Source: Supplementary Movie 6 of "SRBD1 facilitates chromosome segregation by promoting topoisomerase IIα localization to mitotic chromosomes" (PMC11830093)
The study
The authors study SRBD1, a little-characterised protein that binds histones and nucleic acids. In human HCT116 colon carcinoma cells, both SRBD1 gene copies carry an mAID-mClover tag, so that adding the auxin analogue 5-Ph-IAA triggers rapid degradation of the protein. They then film living cells going through division.

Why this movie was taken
It is the SRBD1-degradation case, to be compared with a control cell in another movie. Asynchronously growing cells of degron clone 1 were given 1 µM 5-Ph-IAA for 1 h just before imaging; only cells entering mitosis within the next hour were analysed, so that SRBD1 was lost in late G2. Red is H2B-mCherry (chromatin); green is tubulin-GFP (microtubules). The mClover tag on SRBD1 is also a green fluorophore. Single panel, spinning-disk confocal, 60x objective; 12-16 planes 1 µm apart were collected every 3-4 min. How planes were combined for display is not stated. No clock or scale bar is visible in the frames supplied, and the file may repeat frames.

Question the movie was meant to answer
How do the chromosomes and the microtubules behave over time in a cell that enters mitosis after SRBD1 degradation is triggered?

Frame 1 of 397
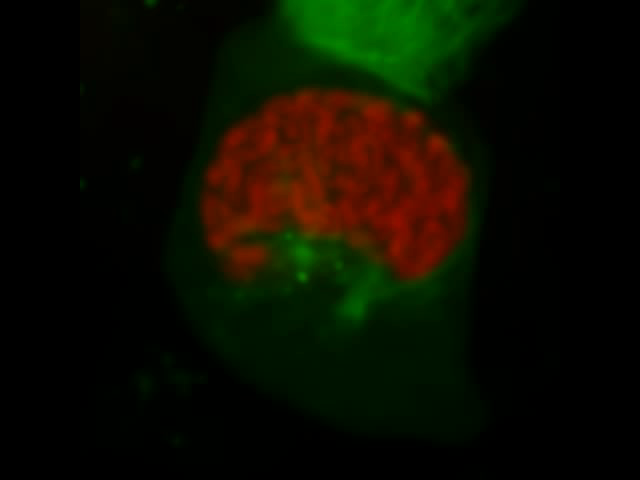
This HCT116 cell is preparing to divide. H2B-mCherry shows the chromatin condensed into a mesh of short, thick threads that still fills one kidney-shaped nucleus with a smooth outline, which fits prophase. The nuclear envelope is probably intact, though it carries no marker here.

Normally, condensins and topoisomerase II compact and disentangle the sister chromatids while cohesin keeps them paired. The duplicated centrosomes separate and, after envelope breakdown, build a bipolar spindle. Kinetochores attach to its microtubules, chromosomes align, and the checkpoint permits anaphase once attachment is complete. Here, 5-Ph-IAA recruits the ubiquitin machinery to mAID-tagged SRBD1, so the cell should enter mitosis short of a protein that binds histones and nucleic acids. The test is which of these steps, if any, then fails.

Tubulin is concentrated in two patches within and beside the nuclear indentation, probably the separating centrosomes with their microtubules; the smaller puncta nearby are harder to identify. Tubulin elsewhere in the cytoplasm is dim and diffuse, whereas the neighbouring cell holds a bright, fibrous array typical of interphase. The nucleus has little green signal, as expected if SRBD1-mClover has been degraded, but without a pre-treatment frame, and with tubulin-GFP sharing the channel, this does not prove depletion.

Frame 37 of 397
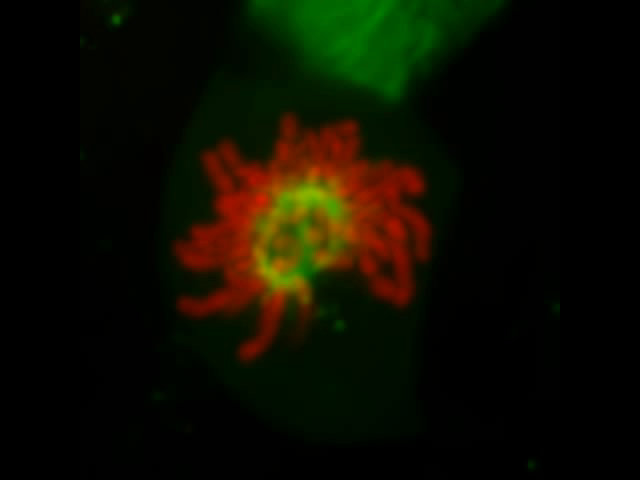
The cell has passed from prophase into prometaphase, and its chromosomes are being captured by a new spindle. The chromatin first resolved into distinct threads, then lost its smooth nuclear boundary as microtubules entered, so the envelope has probably broken down. The two tubulin patches brightened into fibrous asters and moved in among the chromosomes, supporting their identity as centrosomes.

The chromosomes now form a rosette, with rod-like arms pointing outward around a tubulin-rich core. Probably kinetochores are held near the spindle while chromokinesins and growing microtubules push the arms away. Similar rings form in normal prometaphase in other human cells. The tubulin ring suggests a bipolar spindle viewed nearly end-on; two asters were visible earlier, but collapse to a monopolar spindle would also give a rosette.

Condensation into separate chromosomes and initial microtubule engagement therefore proceed after degradation was triggered. Nothing is clearly abnormal yet; alignment and sister separation remain to be tested.

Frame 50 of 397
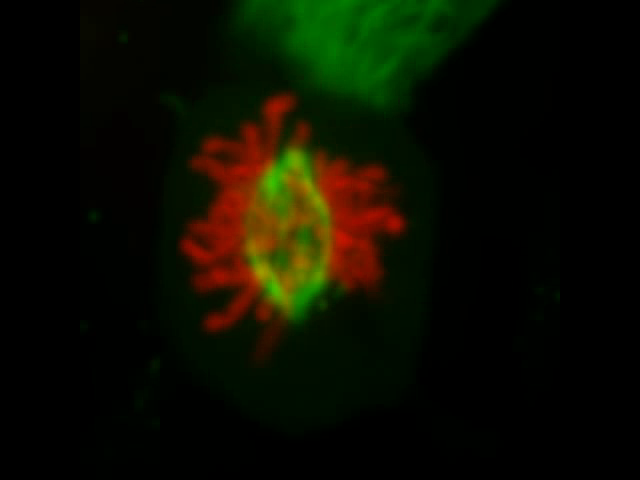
The cell has built a bipolar spindle, and its chromosomes are gathering around the spindle's middle. The tubulin ring stretched step by step into a spindle shape with two focused poles and thick microtubule bundles along its sides, which rules out the monopolar collapse left open earlier. Kinesin-5 probably drives this by sliding antiparallel microtubules apart while dynein and NuMA focus the ends. The spindle may also be tilting into the viewing plane, which would add to its apparent lengthening.

The chromosomes now flank the spindle mainly on its two long sides, with arms still pointing outward, and chromatin overlaps its interior. A ring of chromosomes around the spindle, known from normal prometaphase, would look like this. A few arms remain near the poles and there is no tight metaphase plate, so congression is incomplete.

Bipolar spindle assembly thus proceeds after degradation was triggered. Whether alignment will finish is still open, and incomplete alignment at this stage is not itself a defect.

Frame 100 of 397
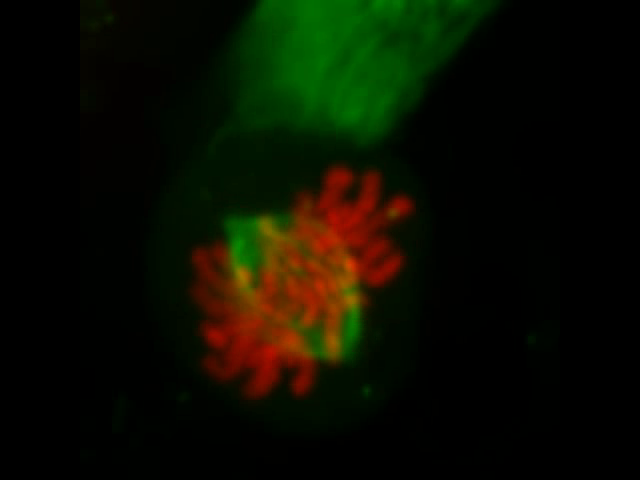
The cell is aligning its chromosomes: most now sit in a broad belt around the spindle's middle, and the spindle has widened and turned. Arms that projected past both poles were pulled back first, although some chromatin later lies near one pole again. Over the interval the spread of H2B along the spindle axis (standard deviation) fell from about 0.26 to 0.20 of spindle length, so congression is working.

The spindle broadened with little change in pole-to-pole length, and late in the interval it swung roughly 40° as the chromosome mass turned with it. Normally such swings come from cortical dynein pulling on astral microtubules, which probably applies here.

Within the spindle, chromatin increasingly forms fine streaks and rods running pole to pole, while thick arms stay splayed outside. A control cell from the same study looks much the same before a normal anaphase. The streaks are therefore probably chromosomes above and below the spindle under ordinary kinetochore tension, rather than a sign of weak chromatin. No two separated chromatid masses are visible, so I cannot call anaphase; whether the sisters can part is still untested.

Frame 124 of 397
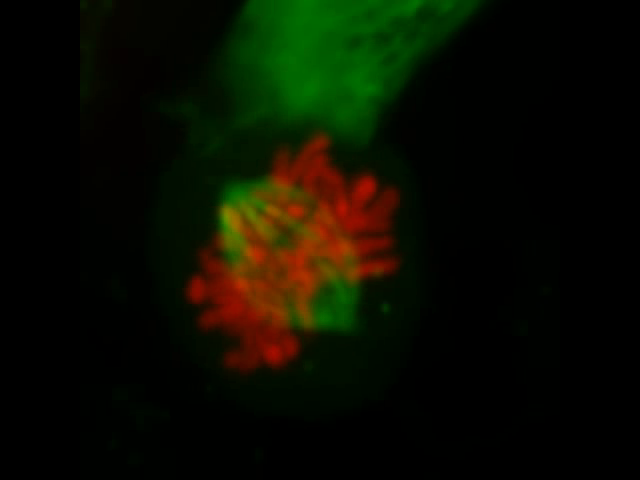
The cell is still held before any visible sister separation: its bipolar spindle persists with the chromosomes in a loose belt around its middle. Arms keep rearranging on both flanks. One arm lay along the outside of one pole, then drew back, leaving that pole clearer, so the chromosomes are still being moved rather than being stuck. The belt is hardly tighter than before, at about 0.20 of spindle length, which a control cell also showed a few images before its anaphase.

Inside the spindle, short rods and streaks shift between images, and by the end several fan toward the opposite pole, where H2B and tubulin overlap. Kinetochore microtubules are probably pulling chromatin poleward, although chromosomes overlying kinetochore fibres could look the same.

The spindle has stopped its large swing, and its ends look broad and blunt, whereas the control's poles were pointed. Weak pole focusing or a tilted spindle could explain that.

If each new image is one acquisition, roughly 60–80 min have passed since the envelope broke down. The control began anaphase after about 45–60 min, so this cell is becoming delayed. An active checkpoint could be holding it, but nothing here reports that.

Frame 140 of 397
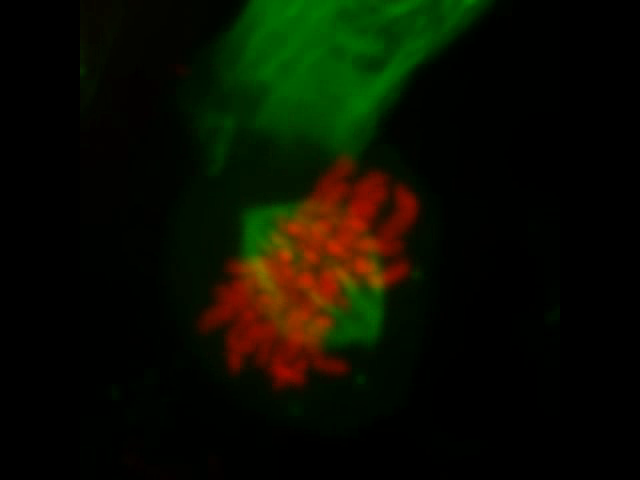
The cell has brought its chromosomes into a metaphase-like plate: they drew back from both poles and gathered into a band across the spindle's middle. The streaks that fanned into one pole had largely withdrawn by the first new image. The chromatin near the other pole then retreated more gradually, leaving a wedge of tubulin mostly free of H2B at each end. Spindle length barely changed, so the chromosomes moved within a steady spindle, probably through kinetochore microtubule dynamics together with chromokinesins pushing the arms.

The spread of H2B along the spindle axis has fallen to about 0.18 of spindle length. A control cell reached a similar 0.17–0.19 just before a normal anaphase, with arms splayed outside its spindle as well. The ragged look here is therefore ordinary for these cells, and alignment is late rather than defective.

Many of the long streaks over the spindle have given way to short rods and dots, probably chromosomes above or below it whose arms point along the viewing axis. The sisters show no separation into two masses. Roughly another 9–12 min have probably passed, and what remains to be tested is anaphase itself.

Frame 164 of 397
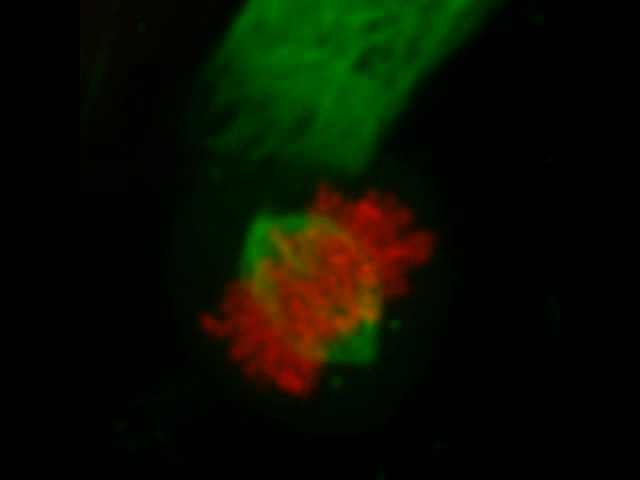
The cell holds its plate for most of this interval and then, in the last image, changes in a way that probably marks the start of anaphase. At first the band stayed as narrow as before, while a few rods moved toward one pole, two of them lying close to it, and partly withdrew. Such excursions fit chromosomes oscillating on a working spindle, although unbalanced attachments could add to them.

In the last image the thick rods are suddenly replaced by a fine mesh across the whole chromatin, and the long outer arms look shorter and more closely packed. A control cell showed the same switch from thick rods to fine mesh 3–4 min before its sisters stood apart as two masses. Sister chromatids losing their cohesion would explain it, since each thick pair would become two thin chromatids. A small focus shift or tilt could contribute, but the spindle's outline is unchanged here.

The spindle has not lengthened and no two masses are visible, so the separation itself is not shown. About 80–110 min have probably passed since envelope breakdown, against 45–60 min in the control, which points to a delay before this step.

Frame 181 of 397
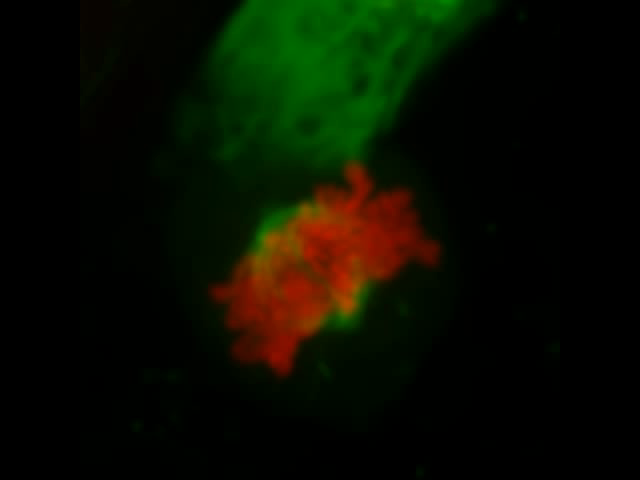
The cell appears to be attempting anaphase and failing: its chromatin leaves the metaphase form, but the sisters do not move apart and the spindle shortens. Pole-to-pole length fell by about a fifth over these images. In a control cell at the matching stage the spindle lengthened by about a quarter while two chromatid masses separated. Kinetochore fibres that shorten while still holding joined sisters would probably draw the poles inward, which fits; tilting could add to it.

The spindle also changes inside. The dense array of fibres thins to a few strands beneath larger polar caps, so many kinetochore fibres have probably shortened or been lost.

The chromatin has gone from a mesh to denser, smoother masses with fewer, blunter arms. Chromatin smoothed in the same way in the control, but as two moving masses, so this smoothing probably belongs to normal anaphase compaction. A narrow cleft divides the chromatin here, but it runs pole to pole, with a microtubule strand along it, so the two lobes are not separated sisters.

Entangled sisters would explain an anaphase programme without segregation. Uncut cohesin is less easy to square with the mesh, though nothing here reports either. Probably another 6–8 min have passed.

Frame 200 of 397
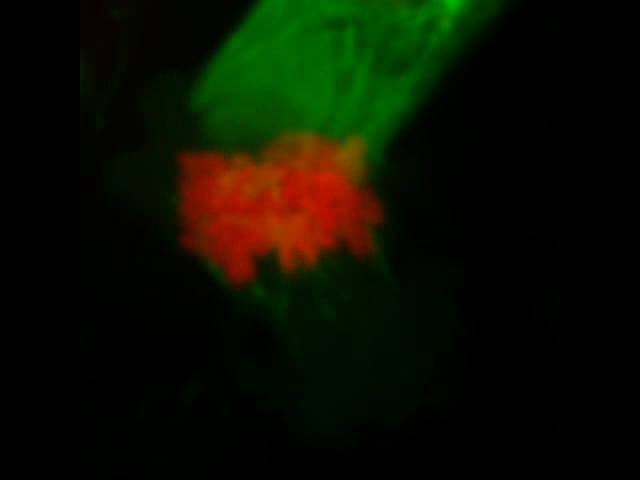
The cell is leaving mitosis with its chromosomes unseparated, and its spindle collapses onto them. The polar caps drew closer together first, then spread into a weak, star-like array over the chromatin rather than disappearing. Thin microtubules grew out from it into the cytoplasm on the side away from the neighbour. Astral microtubules also lengthened in the control as its sisters moved apart, so falling CDK1 activity is the likely cause.

H2B has become denser and smoother than at any time before, forming one thick block with blunt projecting arms. Anaphase chromatin compacts in this way in the control too, but as two masses. The pole-to-pole cleft closed, so it was not sister separation.

The whole block has also moved from the cell's centre to its edge against the neighbour, while the rounded cell stretched out and irregular lobes and blebs formed on the opposite side. An active cortex would do this, as cells normally begin to contract and bleb when they prepare to cleave, but no furrow is clear yet.

Sisters that remain entangled would explain the block; nothing here reports it. Probably 12–16 min passed.

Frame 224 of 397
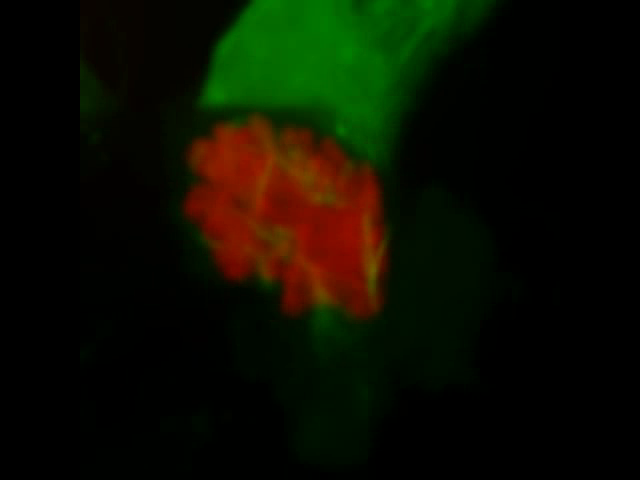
The cell looks further into mitotic exit with its chromosomes still in one mass. The chromatin spread from a compact block into a broader, rounded one, its projected area growing by more than 40% while the H2B signal became more even and dimmer. Separate arms merged into smooth patches with short, blunt knobs at the rim. Cell flattening and early decondensation would both do this.

Two tubulin-rich zones persist over the mass, one toward the neighbour and one on the far side. From the far zone a fan of microtubules spreads into the open cytoplasm, so it is probably a spindle pole that has become an astral centre; the near zone may be the other pole. Late in the interval long, thin bundles run across the chromatin and along one flank. These fit antiparallel microtubules being bundled after CDK1 activity falls, as in a forming midzone, but here they run over and around chromatin instead of between two sets of chromosomes.

The cytoplasm on the far side splits into separate blebs, so the cortex is still active. A defined furrow is not visible. Roughly 12–16 min probably passed.

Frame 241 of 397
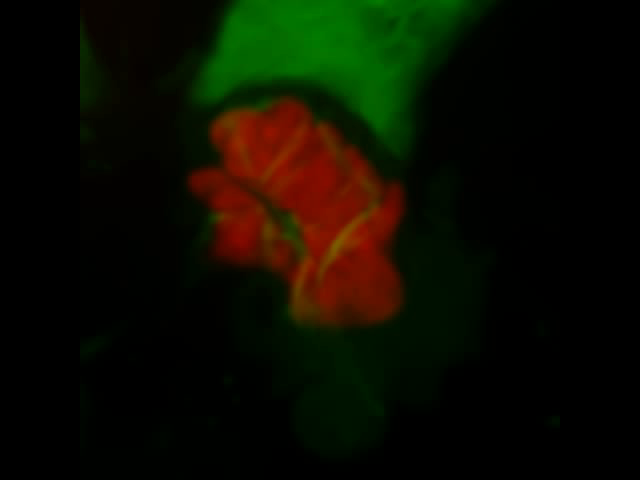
The cell continues to exit mitosis without segregation, and its chromatin is being moulded into a lobed mass around persistent microtubule bundles. The short rim knobs merged first into broader, smoother lobes. By the last image one lobe bulges as an even, rounded block, as expected if chromosomes are decondensing and sticking together. A nuclear envelope may be re-forming around them, but it has no marker here.

A cleft opened beside a smaller lobe and now holds tubulin, while a thick, curved bundle lies in a groove on the opposite flank. The bundles probably block chromatin from fusing or indent its surface. The lobes are unequal and still joined, so the cleft is not evidence of sister separation.

The tubulin in the cleft forms a strand that ends in a focus at the chromatin's far edge, from which fibres still reach the cytoplasm. This supports that zone as a former spindle pole, while the zone facing the neighbour has drawn out into crossing bundles. The flank bundle is steadily brightening, as midzone bundles do when they are gathered together, but no furrow can be seen. Probably 6–8 min passed.

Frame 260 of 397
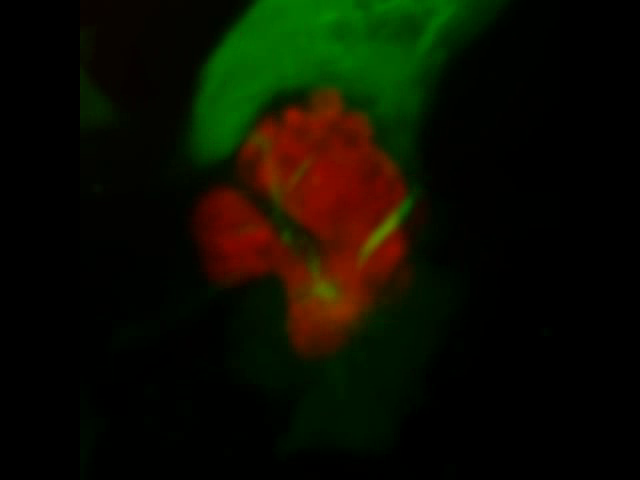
The cell is still shaping its unsegregated chromatin into a multilobed, probably restitution, nucleus, while its remaining microtubules gather into fewer, thicker structures. The smaller lobe beside the cleft swelled and rounded. This fits chromatin decondensing inside a re-forming envelope that has resumed import, though neither is labelled. The lobe remains joined to the main mass at the base of the cleft.

Along the flank, the long curved bundle shortened into a straight, thick rod and brightened by about a third, while thin bundles across the chromatin faded. Tubulin in the cleft extended to its base, ending in a compact bright focus. The focus is probably the centrosome of the far pole. In a control cell, midzone bundles brightened in the same way while the furrow drew them together, so the rod may be part of a midzone.

Small rounded knobs now stud the rim facing the neighbour, and the smooth block noted earlier gave way to a narrower lobe, so my earlier picture of steady merging was too simple, although focus contributes.

Most of the cytoplasm lies beyond the far end of the chromatin, and the amount of chromatin on either side of the rod's level has barely changed. A furrow could be starting there, but no edge shows it after probably another 12–16 min.

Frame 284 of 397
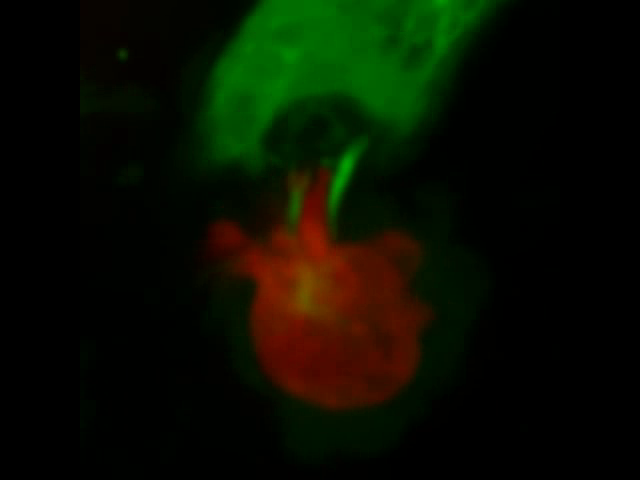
The cell is now passing most of its undivided chromatin away from the neighbour, through a narrowing neck beside the tubulin focus, into one large nucleus-like lobe. The share of H2B on the neighbour's side of the neck fell from more than half to about a tenth. The receiving lobe swelled quickly at first, then more slowly, becoming smooth, rounded and dimmer. Meanwhile the knobby mass facing the neighbour narrowed to a thin finger and the side lobe shrank to a small knob. Still-connected chromatin has therefore flowed or been squeezed across, and the receiving lobe is decondensing, probably inside a new envelope.

Two microtubule bundles flank the finger. The distance between them fell to less than half, and the rod grew brighter still. Bundles that converge and brighten around a shrinking neck are what a late furrow does to a midzone, as in the control cell. Cytokinesis is therefore probably closing here on chromatin that never divided, pushing it to one side and leaving a chromatin-poor compartment by the neighbour. No membrane is labelled, so the furrow remains inferred.

The lobes I read as stable nuclear lobes were transient, so a single restitution nucleus with trailing projections now fits better. Probably 12–16 min passed.

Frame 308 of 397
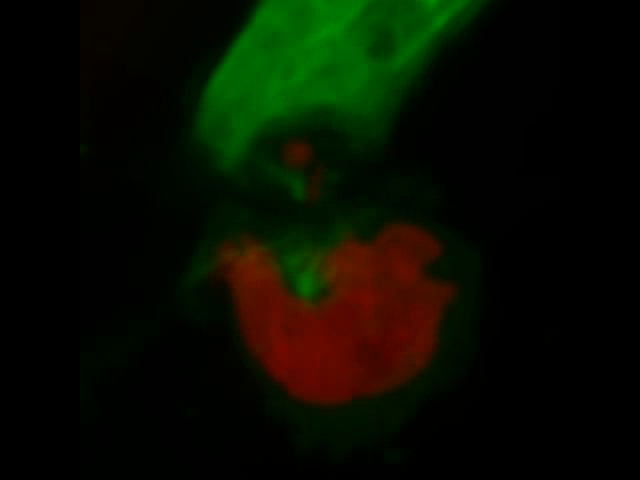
The cell has drawn nearly all its chromatin into the main nucleus, leaving a very unequal partition. Within one new image the finger and both flanking microtubule rods disappeared from view. Two small H2B bodies remained near the neighbour and persisted, with only about 2–3% of the H2B signal, probably as micronuclei or torn chromosome fragments. The finger probably retracted or snapped, though a thin bridge could lie out of focus.

Losing the rods together with the finger supports my midzone and late-furrow idea: cytokinesis may have closed past undivided chromatin, trapping scraps in a nearly chromatin-free compartment. A dark gap now separates that compartment, with its own tubulin strand, from the cytoplasm around the main nucleus. Without a membrane marker, abscission is unproven, but "one restitution nucleus with trailing projections" no longer describes the outcome well.

More gradually, the main nucleus folded into a U around the tubulin focus, from which short microtubules now fan. This strengthens its identity as a centrosome, with microtubules probably indenting the re-forming nucleus. Another 12–16 min probably passed.

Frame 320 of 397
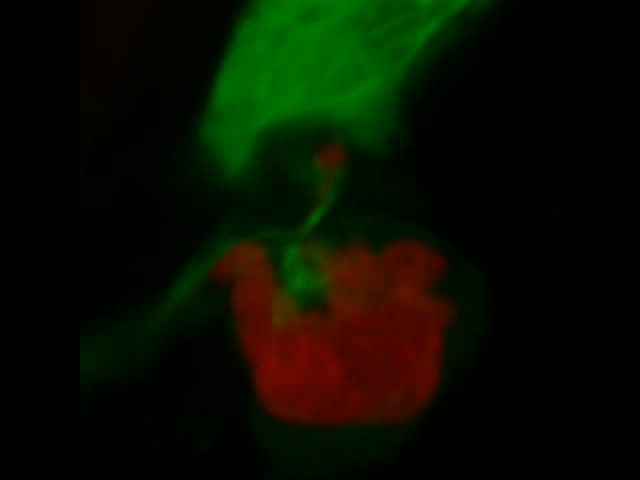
The cell still has a link between its main nucleus and the chromatin scraps near the neighbour, so the partition is incomplete. The rod-like scrap first gained a tubulin signal alongside it. In the last image a thin, curved microtubule bundle spans the dark gap from the nuclear notch toward the round H2B body. A faint H2B thread runs with it, strongest near the round body and dimming toward the nucleus but traceable to its edge. A stretched chromatin bridge therefore probably joins the two sides, inside what looks like a midbody bridge. That fits a late, lopsided cytokinesis with abscission unfinished, although without a membrane marker the bundle could be an ordinary microtubule process.

In the notch, the tubulin focus opened into a hollow ring, then became an irregular patch. Microtubules may be curving around an organelle or vesicle, so its identity as a centrosome is less secure.

A long tubulin-containing process now extends from one side, probably reflecting interphase-like spreading, while the nucleus stays single and lobed with a flatter base. Probably 6–8 min passed.

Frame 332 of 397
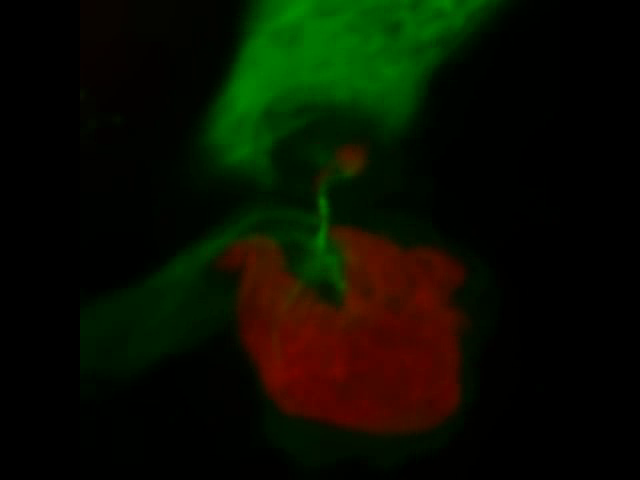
The cell is consolidating its microtubule link to the small compartment instead of cutting it. By the first new image the curved bundle had straightened, brightened and joined the tubulin in the nuclear notch. Faint H2B could then be followed along it from the round body to the nuclear edge; in the second image the H2B is clear only along the far part. A chromatin thread thinning inside a midbody-like bridge would look like this. Stabilised antiparallel microtubules would persist while abscission is unfinished, and trapped chromatin delays abscission in other human cells (PMC4855533). However, the bundle shows no distinct midbody, and an ordinary microtubule process remains possible.

Tubulin in the notch first gathered into a compact patch, then spread along the notch wall. Fine strands now run from there over the nucleus, and others arc into the side process, which has widened. This fits an interphase array forming around a probable organising centre.

The single nucleus has broadened and some of its lobes have smoothed together beside the notch, probably through decondensation and nuclear growth, though focus may contribute. Probably 6–8 min passed.

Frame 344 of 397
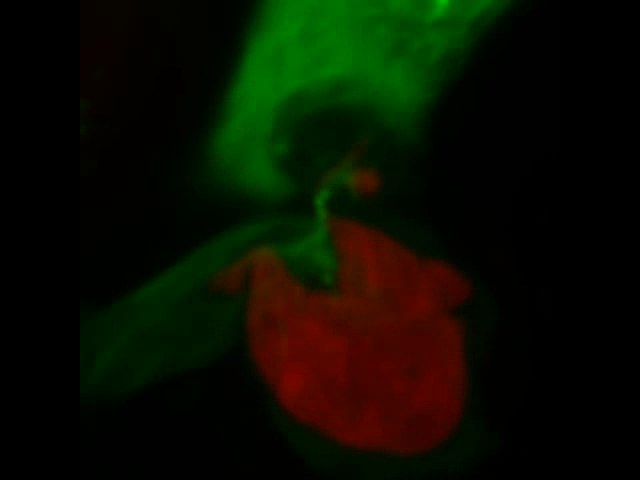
The cell keeps its microtubule link to the small compartment, but the link has slackened rather than tightening toward a cut. Its straight part shortened first, with tubulin curving under the round H2B body. The bundle then kinked as that body moved closer to the main nucleus, so the straightening I described earlier was temporary. Reduced tension or movement of the compartment could explain this.

The far end of the H2B thread has come away from the round body and now points toward the neighbour. It is probably stretched chromatin from the torn finger, with the round body as a micronucleus. The thread fades along the brightest part of the link, so it can no longer be followed to the nucleus with confidence; it may have thinned or parted. Abscission remains unproven.

Tubulin in the notch became diffuse, then fibrous again, with strands continuing into the brighter side process, which supports an interphase array. The main nucleus remains single and unevenly lobed, bulging away from the neighbour and with one lobe tapering to the base of the link, as if held there. There is no late segregation. Probably 6–8 min passed.

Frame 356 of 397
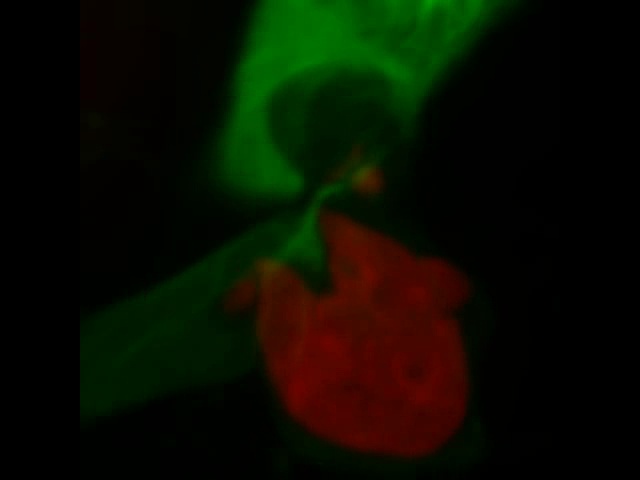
The cell keeps its microtubule link while its main nucleus settles further into an interphase state. The link's sharp kink opened into a smooth, thinner curve, and tubulin now overlaps the round H2B body, so the slackening I described was temporary. The chromatin thread persists, although it cannot be followed all the way to the nucleus. The link therefore looks flexible and still uncut, as an unfinished cytokinetic bridge would, but without a clear midbody this remains a guess.

At the far end of the link a rounded, mottled body without H2B now fills the hollow in the neighbour. It is probably the chromatin-poor daughter compartment rounding up, though the neighbour's own unlabelled nucleus could look similar.

Tubulin in the notch withdrew from its base and gathered at its mouth into a wedge that tapers into the link. The microtubules are probably anchored or bundled there, perhaps where the cell narrows into a bridge.

Inside the nucleus, small H2B-poor spots appeared, one with a brighter rim. They are probably re-forming nucleoli with chromatin around them, which would support mitotic exit, although focus could also reveal them. The nucleus remains single and lobed, with no late segregation. Probably 6–8 min passed.

